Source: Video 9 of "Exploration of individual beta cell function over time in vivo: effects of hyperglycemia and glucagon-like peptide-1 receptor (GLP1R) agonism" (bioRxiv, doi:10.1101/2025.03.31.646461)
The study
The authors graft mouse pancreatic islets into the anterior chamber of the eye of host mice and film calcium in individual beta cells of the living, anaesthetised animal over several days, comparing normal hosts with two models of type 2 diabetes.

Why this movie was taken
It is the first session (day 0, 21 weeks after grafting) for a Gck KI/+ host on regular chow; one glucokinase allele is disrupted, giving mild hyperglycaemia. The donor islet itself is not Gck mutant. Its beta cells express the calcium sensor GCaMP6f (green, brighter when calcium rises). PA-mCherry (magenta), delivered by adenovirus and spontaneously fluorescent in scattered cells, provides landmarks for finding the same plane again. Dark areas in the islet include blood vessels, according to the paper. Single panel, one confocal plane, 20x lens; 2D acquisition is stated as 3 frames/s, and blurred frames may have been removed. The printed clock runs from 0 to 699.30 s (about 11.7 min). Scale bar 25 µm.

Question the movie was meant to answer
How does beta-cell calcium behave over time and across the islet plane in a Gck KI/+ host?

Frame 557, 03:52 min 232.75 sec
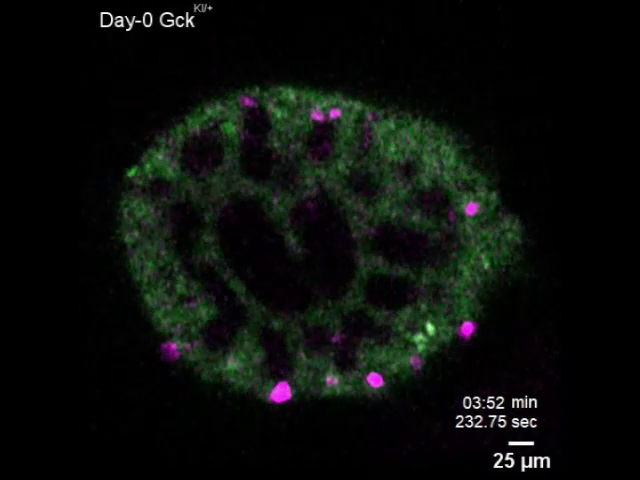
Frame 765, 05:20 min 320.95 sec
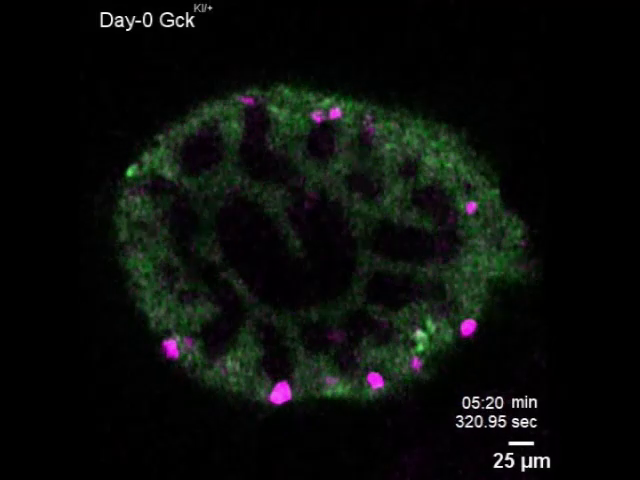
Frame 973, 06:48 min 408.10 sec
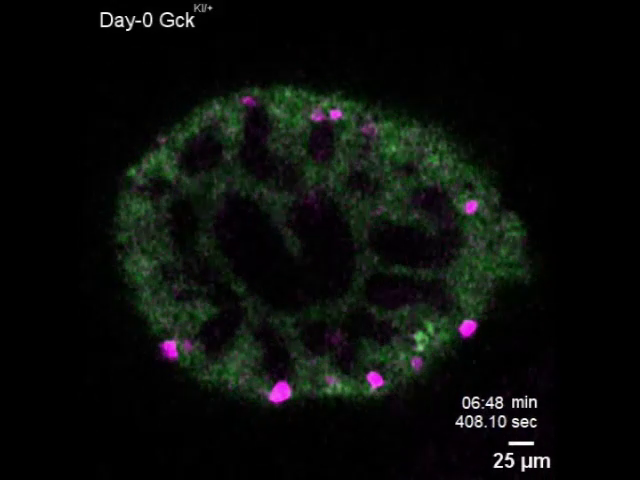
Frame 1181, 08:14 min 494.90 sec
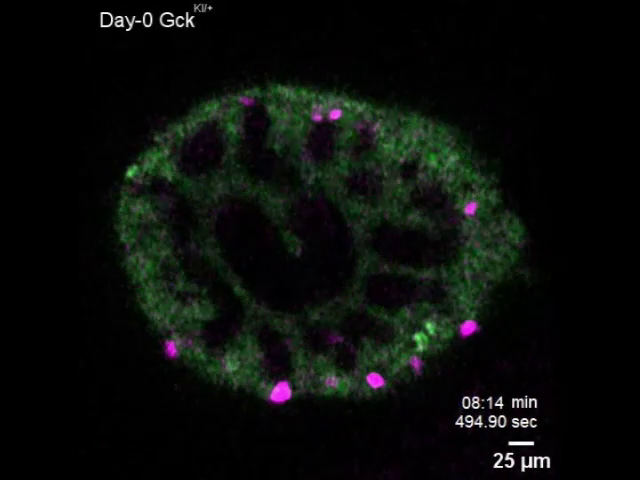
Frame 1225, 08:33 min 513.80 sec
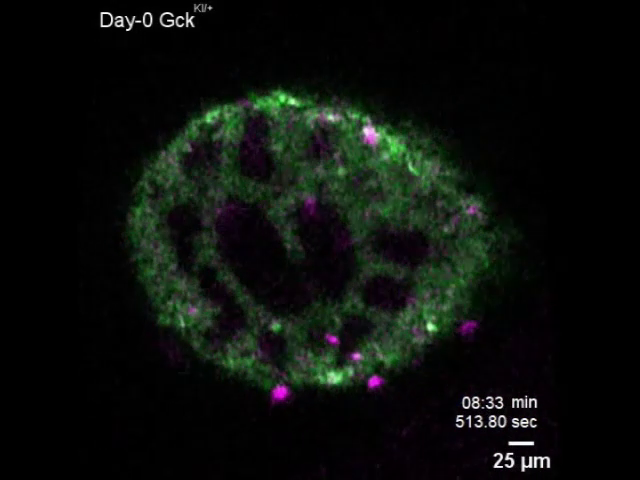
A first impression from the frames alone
Pulses cluster into two bouts separated by lulls, as if riding on a slow envelope of several minutes. Seen: the margin is quiet to about 165 s, pulses from 169 to about 340 s, shows mostly faint events until about 476 s, pulses again with wider extent to about 660 s, then falls quiet. The bout centres lie roughly 5 to 5.5 min apart. Established: islets can show compound oscillations, with fast calcium pulses superimposed on slow metabolic oscillations lasting several minutes. Inference: the failed 30 s and 55 to 60 s rhythms may be fast pulses gated by a slow metabolic envelope rather than random drift in and out of threshold. Two bouts cannot prove a period, and slow drift in host glucose or anaesthetic depth could do the same.

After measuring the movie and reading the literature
Islet-edge calcium pulses come in two bouts
In one grafted islet, calcium pulses at the edge occurred in two groups starting about five minutes apart with a nearly silent gap that focus does not explain, but two unequal groups cannot show that a slow internal rhythm drives them.

Beta cells in mouse islets can fire calcium pulses every few tens of seconds, sometimes grouped by a slower metabolic rhythm of several minutes. The first reader saw two groups of edge pulses here and suggested such a rhythm. The tests that idea needs cannot be run: one islet, two bouts and a single interval give no period, and nothing reports metabolism, glucose or anaesthesia.

The grouping itself is seen. Of six groups of rim sectors, none pulsed before 165 s, five did in the first bout, one in the lull, all six in the second bout and none after 660 s. The leading group gave 14 pulses, all inside the bouts. Because the plane correction was fitted on quiet frames, I rely on raw fractions at the same plane: 0.069, 0.022 and 0.108 for first bout, lull and second bout, and 0.034 against 0.363 for the early quiet period and second bout. No stretch of clock is missing. The paper plots both clusters in Fig. 2L(i) and 2M(i) but the passages I read do not discuss them.

The cause is untested. For an envelope: starts 308 s apart and pulses near 30 s apart fit ranges reported for mixed oscillations in living mice, groups fire nearly together in the second bout, and the level between pulses is slightly raised in both. Against: a regular rhythm would fill the first 37 s, which are flat; the bouts differ more than twofold; one group fires in the lull; and neither of two later sessions of this islet shows two bouts. Clustering is not established: P = 0.52 for uniform timing, 0.085 with a refractory time, 0.02 only after dropping one weak event.

Of four other movies measured, one, on high-fat diet, shows two trains with a sparser stretch between.

Six of seven wider pulses, and none of six narrow ones, follow a large plane excursion. Jumps near 85 and 678 s bring no pulse, two others come at a pulse's end, the red signal rises with green, and the operator refocused by hand. Focus therefore does not make the bouts but may alter how wide pulses look; a link with eye movement or anaesthetic depth is only a possibility.

Verdict: bouts confirmed in one session, envelope undecided, an ordinary kind of pattern already drawn in the source. Recordings of 30 min or more with glucose, anaesthetic and plane tracking would decide.

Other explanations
1. Compound (mixed) oscillation with a slow metabolic envelope, about 35%. For: 308 s and about 30 s fall in the in vivo ranges of PMC8289414; groups coincide in bout 2; raised level within bouts. Against: one interval only, no bout at 0-37 s, no repeat in 2 later sessions. Metabolic cause untested.
2. Host state (glucose, isoflurane, arousal), part of the 50% above. For: Gck KI/+ hosts had variable glucose, 12-20 mM; 6 of 7 wider pulses (peak fraction at least 0.15: 197, 217, 245, 517, 584, 640 s, not 555 s) follow plane excursions at or above the 90th percentile, 0 of 6 narrow ones do; cross-correlation 0.38, motion leading about 5 s, circular-shift 99% level 0.31. Against: of about 10 clusters of large jumps, those near 85 and 678 s have no pulse and those near 590 and 645 s come at the end of one; the area correlation is weak (0.25, -0.23); red rises with green, so PC1 is not independent; the 15 s window ends 3 s after onset; chosen post hoc. Operator refocusing could also explain it.
3. Focus makes the bouts, about 5%. Against: plane-matched comparison; pulses at 276, 306, 336 s with a steady plane. Pulse width may still be affected.
4. Chance grouping, about 10%: not excluded by a check.

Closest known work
Nearest: PMC8289414 (passages read). In vivo mouse islets show fast, slow and mixed calcium oscillations, mixed the commonest; slow periods about 1-10.3 min, fast about 4-31 s. Same: fast pulses grouped on a minutes scale in a living animal. Differs: native pancreas, after glucose injection, no Gck host. What is left as new is only the setting: weak, mostly local rim pulses in an eye graft in a Gck KI/+ host, in one session.
PMC8021717 (passages read): in slices, fast oscillations are densest at maxima of slow ones, more clearly in 8 mM glucose. Differs: ex vivo.
PMC8397709 (passages read): eye-grafted GCaMP6f islets ranked by wave extent in 133 s films, too short for a 5-min pattern.
PMC11996457: the source preprint, seen in search only.

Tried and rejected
Missing frames as the cause of lulls: clock continuous. Focus as the cause of the bouts: plane matching speaks against it. First rim measure on other movies with fixed mask and whole-movie baseline: dominated by plane drift; replaced by per-frame mask and running baseline, which finds strong pulses in WT and HFHS but can hide slow plateaus, so it does not test for them. It also missed the 276 and 387 s events in the main movie. Day-1 group peaks in a check use the drift-affected measure: sector groups peak throughout, so only the later wide train in a check is relied on. Uniform-timing test: no clustering (P = 0.52). Motion coupling was not tested in other movies. Checks failed for memory.

